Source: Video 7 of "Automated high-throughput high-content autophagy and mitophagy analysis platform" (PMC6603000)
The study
The authors put pH-sensitive Rosella reporters into the AAVS1 locus of human induced pluripotent stem (iPS) cells and build automated image analysis to stage and count autophagy and mitophagy structures.

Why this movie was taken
It is part of the basic live description of the mitophagy reporter line. Healthy-control cells express ATP5C1-Rosella, a mitochondrial protein fused to DsRed (red, pH-resistant) and pHluorin (green, quenched in acid). Yellow or green means non-acidic reporter; red without green means reporter in an acidic compartment. No drug is mentioned. Single confocal plane, spinning disk, one merged panel. The printed clock, with channels labelled mRFP1.2 and EGFP, runs from about -63 to +11 min; interval not stated. Played at 25 fps. Scale bar 5 µm in the frames (the legend says 20 µm).

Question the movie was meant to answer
How do the mitochondria and any acidic, red-only vesicles look and behave over about an hour?

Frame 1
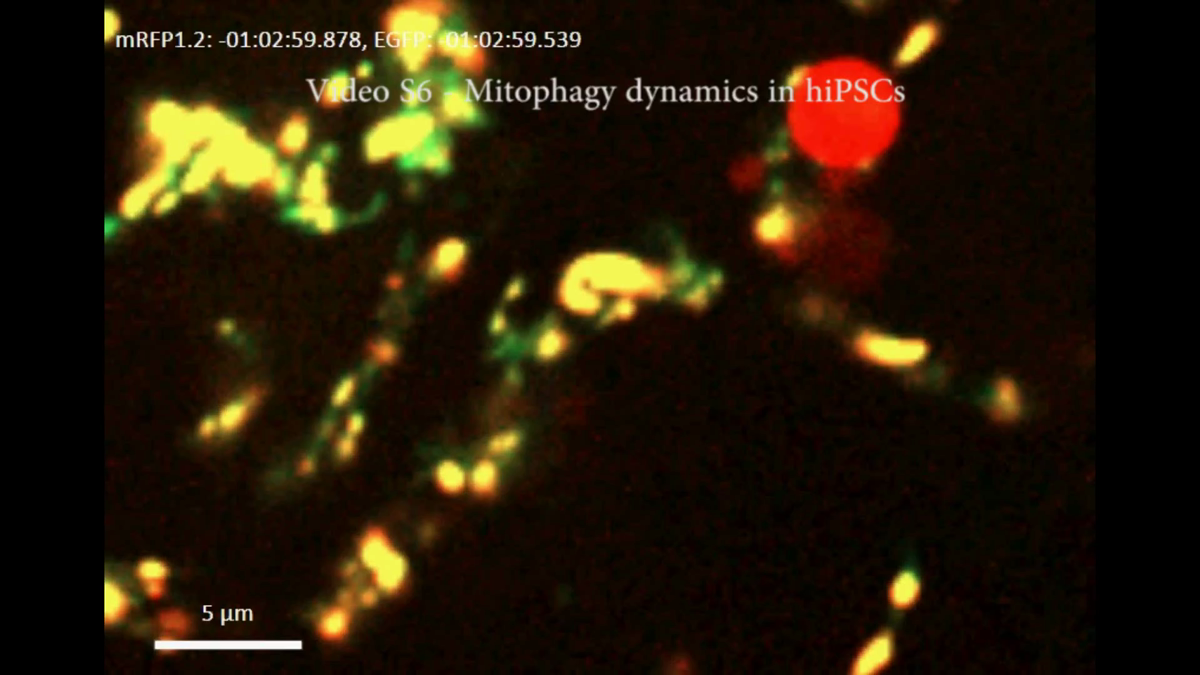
These human iPS cells carry a mitochondrial reporter whose two halves report different things. ATP5C1, the gamma subunit of ATP synthase, faces the matrix, so in a working mitochondrion DsRed and pHluorin should both shine in its alkaline interior. In mitophagy, a membrane encloses a piece of mitochondrion and delivers it to a lysosome, where acid quenches pHluorin while DsRed persists. With no drug mentioned, the recording tests how much of this turnover runs at baseline and how its end products behave.

Most of the mitochondrial population is non-acidic now: short rods, beads and dense clumps carry both signals. They line broad reporter-free areas, probably nuclei, which fill much of an iPS cell. Some thin tubules lean toward pHluorin, perhaps because newly made DsRed matures slowly, though focus or channel scaling could contribute.

One round compartment nearly 4 µm across holds DsRed without visible pHluorin, with dimmer DsRed-only bodies beside it. It is probably a large autolysosome that has accumulated mitochondrial protein from earlier rounds, since it is far wider than any single rod here. Mitochondria touch its rim, but one plane cannot show whether they are being engulfed or merely lie alongside. Smaller, DsRed-leaning spots among the rods could be early acidifying cargo.

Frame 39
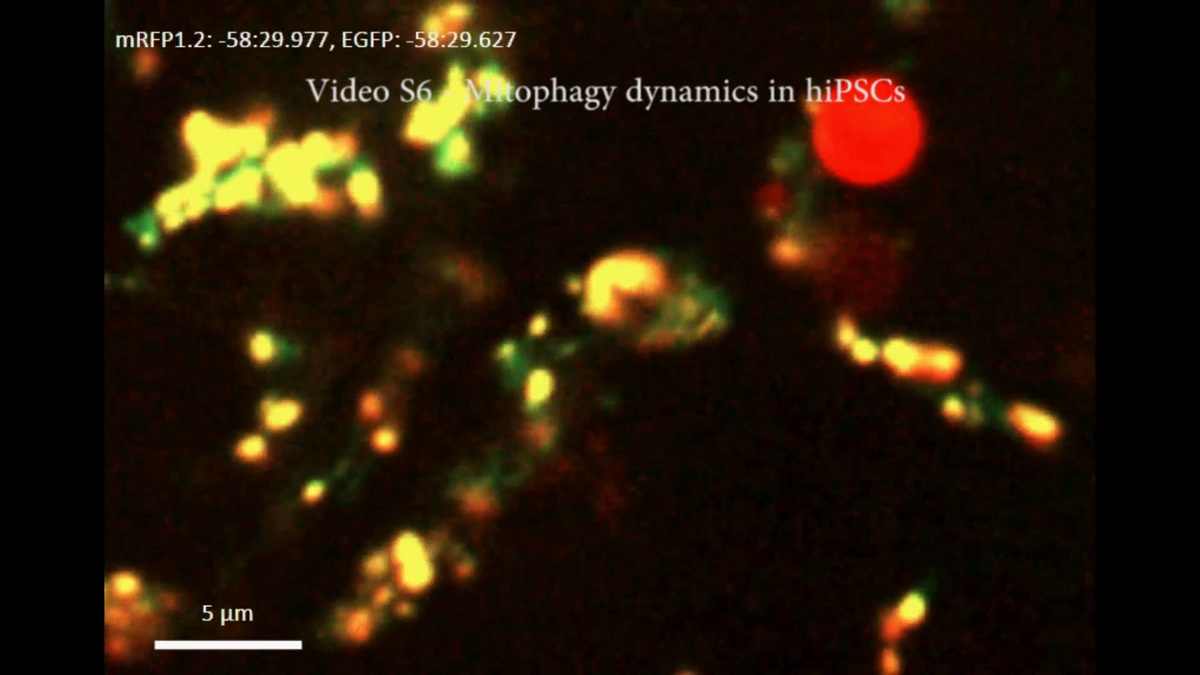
The mitochondria keep rearranging over these four and a half minutes, while the large acidic compartment hardly changes. It stays round, similar in size and without visible pHluorin, and shifts less than 1 µm along with its neighbours. That fits a stable store of earlier cargo, kept acidic presumably by the lysosomal proton pump; no mitochondrion visibly enters it.

Among the reporter-positive mitochondria, the curled one rounds up beside thin tubules, and one short rod resolves into two bodies. This could be Drp1-driven fission, though a single plane cannot exclude two mitochondria sliding apart.

One mitochondrion beside the nucleus-like area first loses pHluorin relative to DsRed, then dims in both. Acidification should spare DsRed, so it more likely left the focal plane, and DsRed-leaning colour alone is weak evidence of mitophagy. Small, faint DsRed-only spots also come and go along the central strand, probably mobile mitolysosomes crossing the plane.

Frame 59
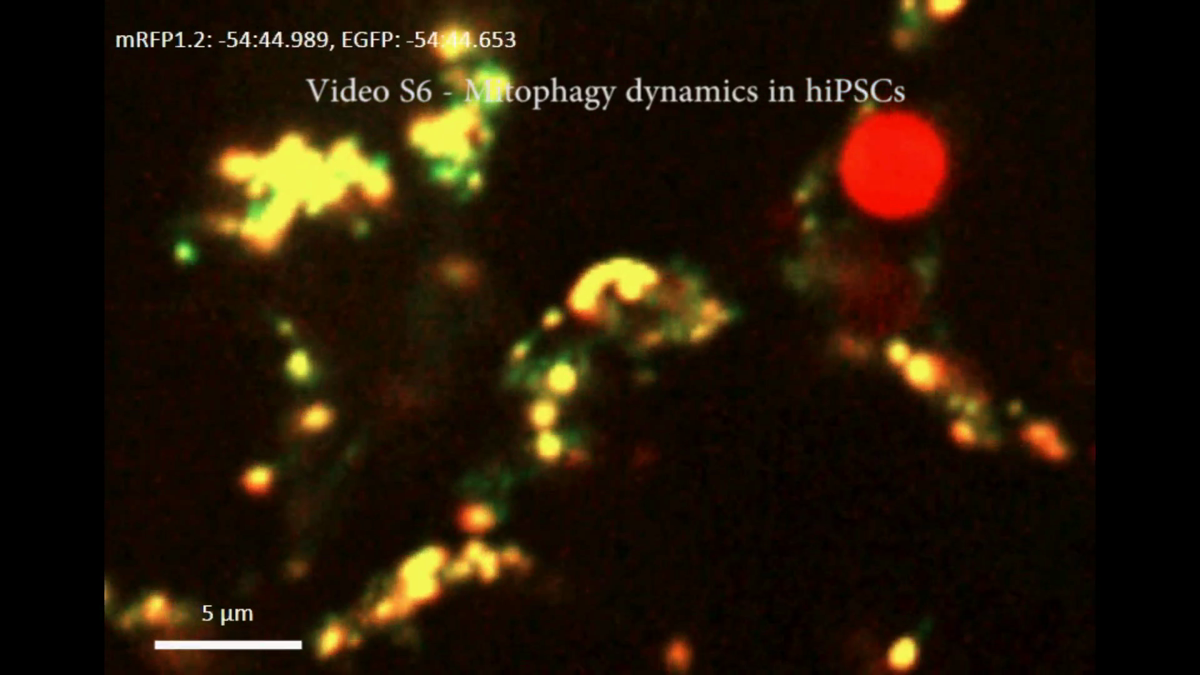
The mitochondria are being moved and reshaped, with no clear new delivery to acid. A two-lobed mitochondrion, or a touching pair, comes into view at -56:45, travels about 1.5 µm toward the dense clump in the 15 s before -56:00, then stalls with a gap of nearly 1 µm still open at -55:15. That burst and stall suggest motor transport on microtubules. By -54:45 it is gone from its place; it may have joined the clump or left the plane, and no merging is seen. The clump's narrow arm of small mitochondria folds in or leaves the plane, with one pHluorin-leaning bead now lying apart.

The curled mitochondrion opens into an arch, so its earlier rounding was reversible rather than a step toward disposal.

The large acidic compartment stays near 4 µm and DsRed-only. It shifts about 1.5 µm, and the dim DsRed-only body and the nearby mitochondrial strand move broadly with it while the curled mitochondrion stays put. This suggests local cell or cytoplasmic movement rather than stage drift.

Two DsRed-leaning spots fade in both signals, which fits leaving focus better than acidification.

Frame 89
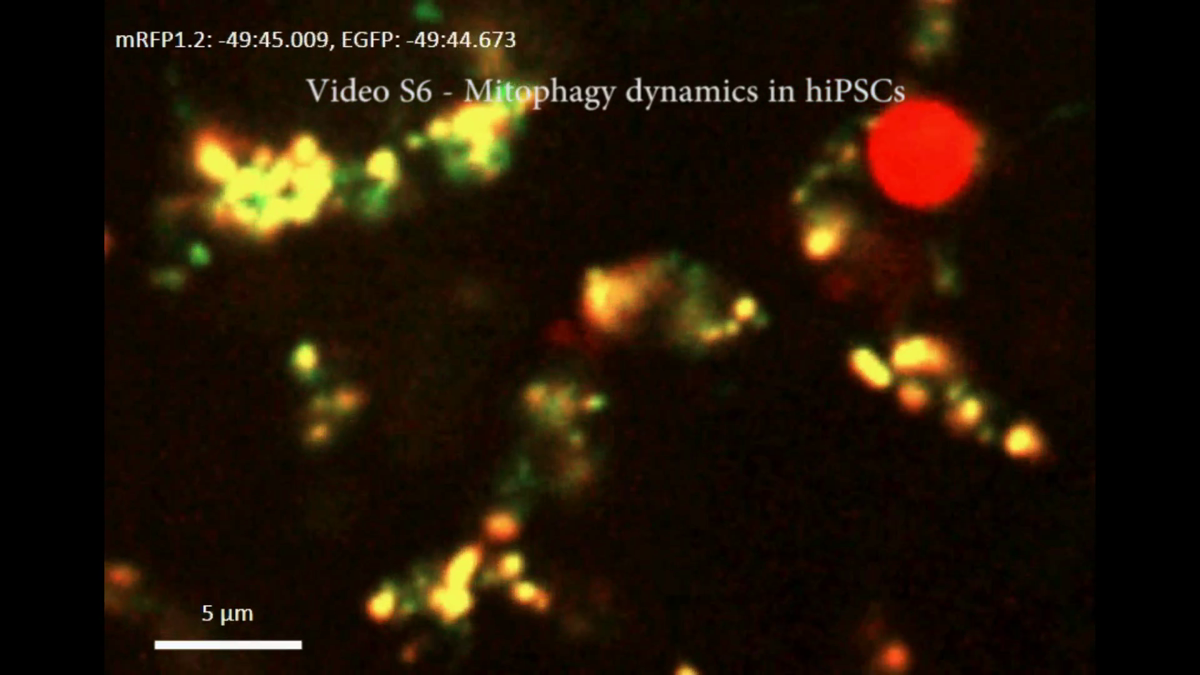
A mitochondrion meets the large acidic compartment and stays at its rim, while the compartment keeps its cargo store without visible pHluorin. The mitochondrion appears beside the rim at -51:45, carrying both signals, and touches it at -51:30. It dims by -51:00, but a faint trace with some pHluorin is still at the rim at -50:30 and now. Dimming in both signals at one place fits a mitochondrion tilting or sinking out of the plane while staying close, though partial uptake cannot be excluded, because bright DsRed would hide a newly quenched fragment. The compartment's cross-section narrows only slightly, to about 3.4 µm around -53 to -51:30, and recovers to nearly 3.9 µm, which fits a sphere bobbing through the focal plane.

Beside the dim DsRed-only body, another mitochondrion goes from hazy and DsRed-leaning to bright in both signals, the reverse of acidification, so focus probably contributes to such colour shifts.

Along the strand, two rods meet end to end, then separate and lie side by side, suggesting transient contact rather than lasting fusion. The arched mitochondrion curls again, then blurs. A DsRed-only spot now lies beside it, probably a mobile mitolysosome; its origin is not visible.

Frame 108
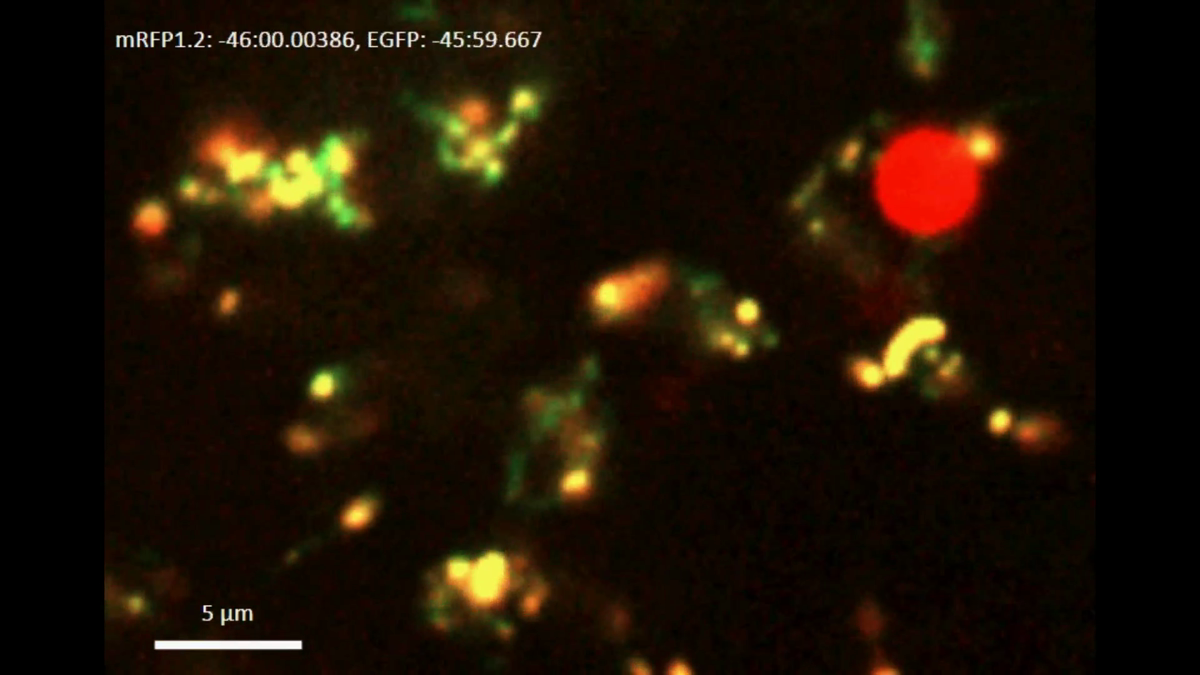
The mitochondrion at the acidic store's rim stays there, repeatedly bright in pHluorin, without visible consumption. It brightens in both signals at -48:45, at -47:45 and again around -46:00, and fades each time to a DsRed-leaning haze without vanishing from the rim. If it is one mitochondrion, it has bobbed through focus while staying next to the compartment since about -51:30. Delivery into acid should have ended its pHluorin signal, so this long apposition looks more like tethering or crowding than uptake.

The large compartment holds at 3.7 to 3.9 µm without visible pHluorin, then slips about 1 µm toward the mitochondrial strand in the last minute while the strand hardly moves, so here the compartment moves independently. The dim DsRed-only body between them remains a disc roughly 3 µm wide, perhaps a second large autolysosome mostly outside the plane.

In the strand, one mitochondrion sharpens into a curved rod about 2.5 µm long, probably by tilting into the plane. Its shorter neighbour touches its end, then pulls partly away, again suggesting contact without lasting fusion. The small DsRed-only spot beside the curled mitochondrion disappears within 30 seconds.

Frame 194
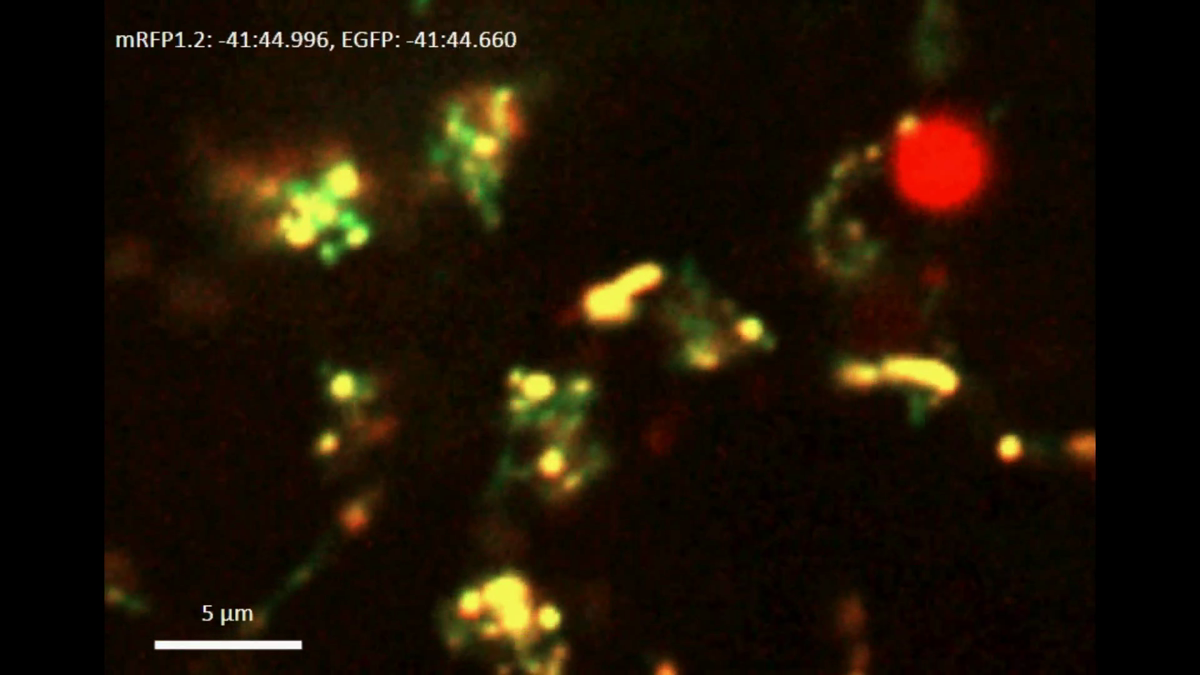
A small mitochondrial body makes close contact with the large acidic compartment, and the authors label this "Kiss and run": brief docking, possibly with limited exchange, then separation. The body lies near the end of a beaded mitochondrial arc. It is at the rim with both signals by -42:45, dims to a haze at -42:30, and is clear again from -42:00 to now. Its persisting pHluorin argues against complete acidification so far, but cannot show whether membranes fused. Mitochondria-lysosome contacts tethered without fusion, described in other cells (PMC7985376), would look similar. The "run" is not yet visible.

The other rim mitochondrion, on the opposite side, fades after -46:00 to a trace by -45:30 and is gone by -43:45; its fate is unseen. The compartment narrows to a blurred disc just under 3 µm at about the same time, then recovers to about 3.3 µm, again fitting focal movement.

Elsewhere, a DsRed-leaning mitochondrion regains strong pHluorin by -42:45, then resolves into a knob and thinner rod between -42:00 and now, so its earlier colour was not committed acidification. The curved rod and its neighbour touch again, without proof of fusion.

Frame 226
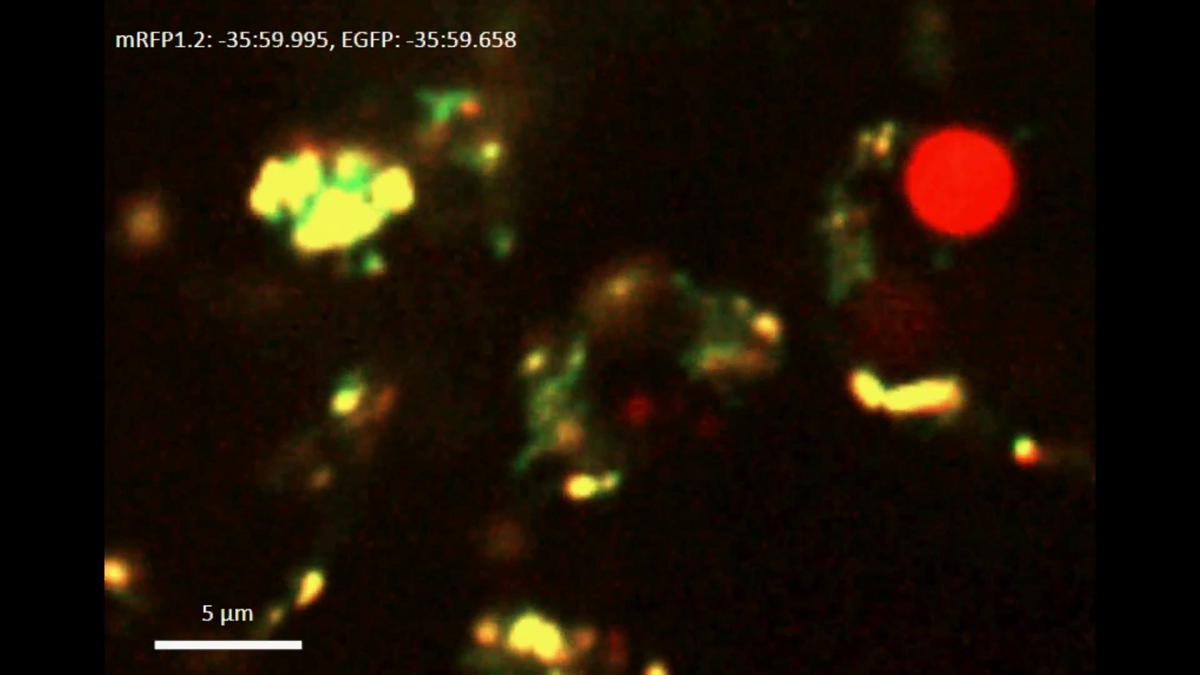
The authors' "kiss and run" now reaches its run, and then the contact briefly returns. The small mitochondrial body stays at the acidic compartment's rim until about -39:15, looks fainter and more DsRed-leaning by -39:00, and is gone from the rim by -38:00. That makes the first contact about three and a half minutes, against an average near 88 s for mitochondria-lysosome contacts in human neurons (PMC7985376). At -37:30 a bright body with both signals is at the same rim again, dim 15 s later. If it is the same one, it returned with pHluorin intact, so it had not been consumed. The end of the beaded arc now sits clear of the rim, still carrying pHluorin. The compartment shifts about 1 µm away from the arc, so its own movement helped part them. It recovers to about 3.8 µm and stays quenched, again fitting focal movement.

The curved rod and its neighbour separate by -40:45 and touch again by -36:45, repeating contact without proven lasting fusion.

The dense clump grows brighter in both signals, mostly after -39:00, to about 5.5 µm across, probably as mitochondria gather or rise into focus. A central two-lobed mitochondrion blurs and fades in both signals, so defocus explains it better than acidification.

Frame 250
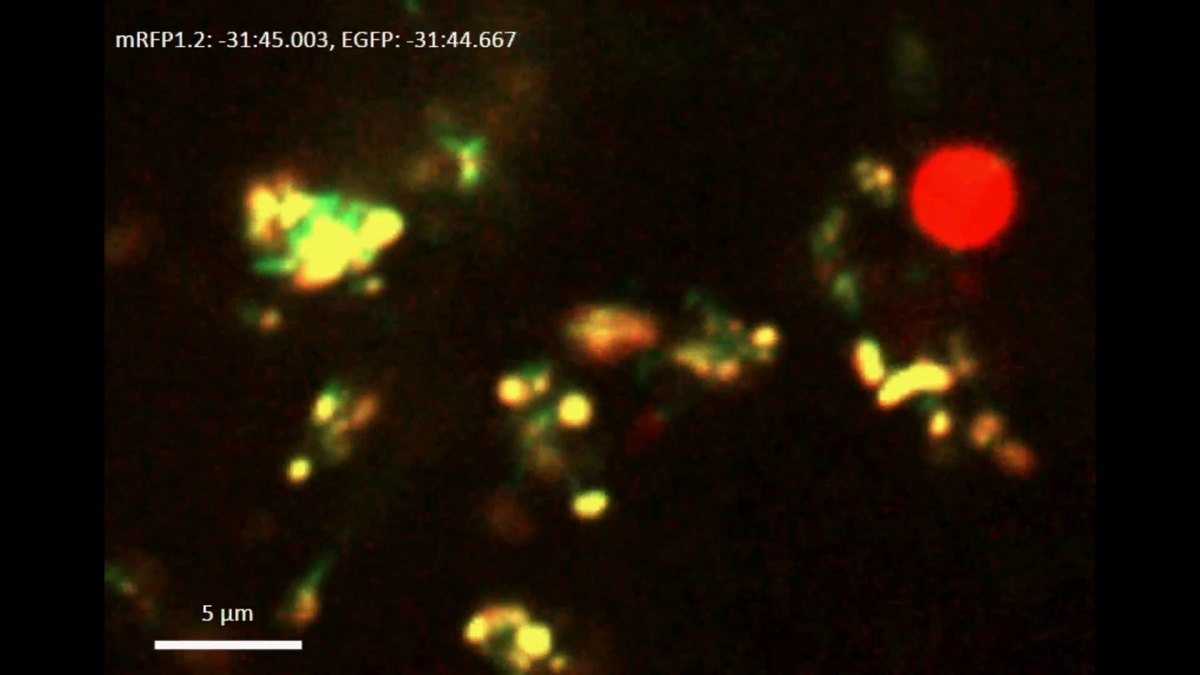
The mitochondria keep changing shape and neighbours, but none shows a clear passage into acid. Two round bodies about 1.2 µm wide stand out sharply in the last 15 s among thin, pHluorin-leaning tubules, carrying both signals. So sudden an appearance fits mitochondria rising into focus better than tubules rounding up; their pHluorin makes them no evidence of mitophagy. Nearby, a DsRed-leaning mitochondrion brightens, dims and brightens again, and farther off a hazy DsRed-leaning bead becomes bright in both signals. Such reversals again fit focal movement.

A small DsRed-only spot behaves differently: it stays without visible pHluorin through most of these four minutes while shifting by 1–2 µm. If it is one object, it is probably a mobile mitolysosome.

The large acidic compartment remains quenched at about 3.7 µm. The beaded arc's end reaches close to its rim at -35:45 and more faintly at -34:30, then sits clear with pHluorin intact, so contact can recur without visible delivery. The curved rod and its neighbour bend into a V, then nearly part.

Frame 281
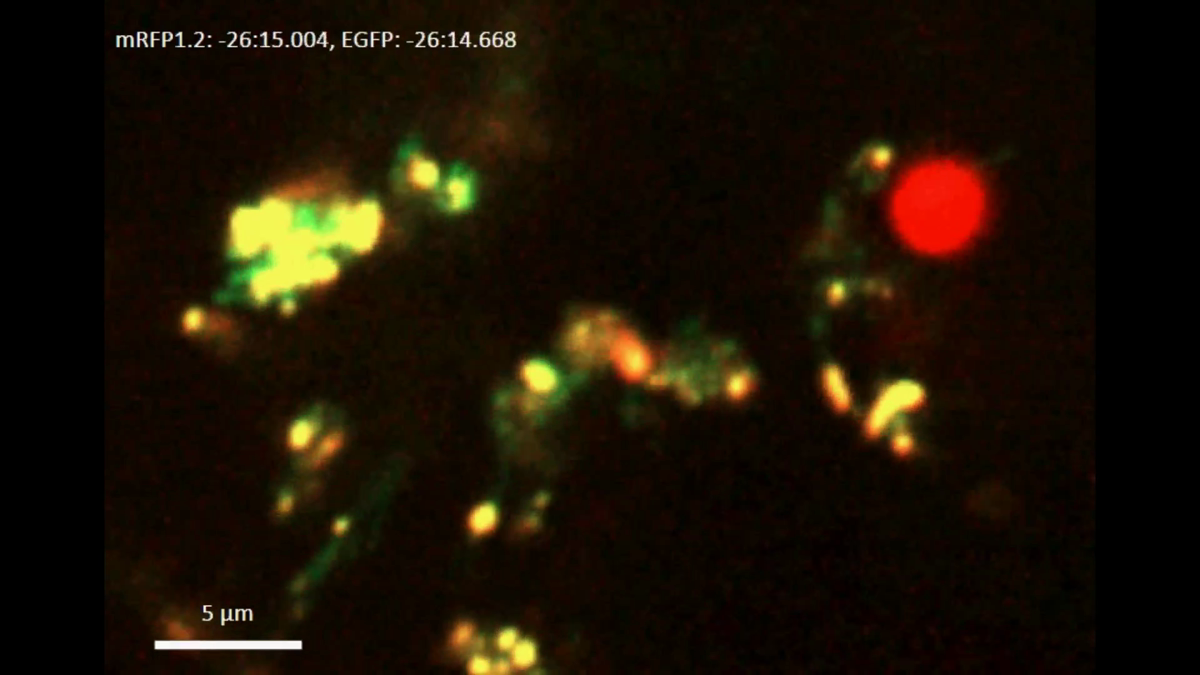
The mitochondria keep meeting and parting, and no cargo is visibly lost to acid. The curved rod and its neighbour touch in a V by about -30:00, are still joined at -29:00, show a narrow gap by -27:45, and now lie further apart with pHluorin intact. Repeated parting supports contact without stable fusion.

The large acidic compartment dims and blurs to roughly 2.5 µm at -29:00, then recovers to about 3.3 µm. No pHluorin appears, so it probably dipped out of focus without leaking protons. The beaded arc's tip stays clear of its rim, while a bead carrying both signals sharpens midway along the arc.

The central DsRed-leaning mitochondrion turns hazy, then sharpens after -27:45 into a compact body still leaning to DsRed. Because it is now sharp, defocus explains this less easily, making it a better candidate for early acidification, though remaining pHluorin leaves that unproven.

The small mobile DsRed-only spot is no longer visible, probably having left the plane.

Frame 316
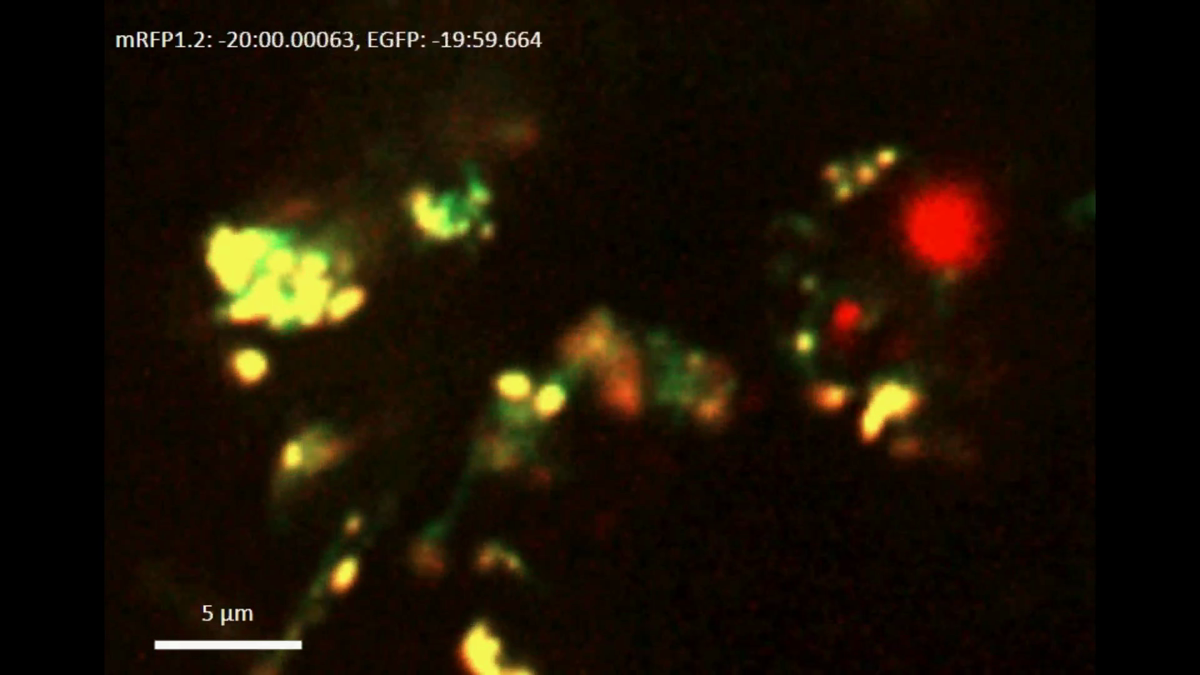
The mitochondria keep dividing their time between contact and separation, and the best acidification candidate now falls away. The central DsRed-leaning mitochondrion is already bright in both signals at -25:30, leans to DsRed again, and then spreads into a bright arch with both signals from about -23:30 to -22:15, before turning hazy and DsRed-leaning by -21:00. Its matrix was therefore probably never committed to acid.

Beside it, one round mitochondrion elongates into a touching pair by -24:00, and two bodies now lie just over 1 µm apart, both with pHluorin. This could be fission, though a neighbour rising into focus would look similar. The curved rod and its neighbour touch again around -22:15 and part.

A DsRed-only spot appears outside the beaded arc at -22:45 and is no longer distinct 30 s later, and a DsRed-only body about 1 µm wide now sits inside the arc. This may be one mobile mitolysosome, but its path is unseen. The large compartment blurs and narrows to between 2.3 and 2.8 µm, probably by defocus, and stays quenched.

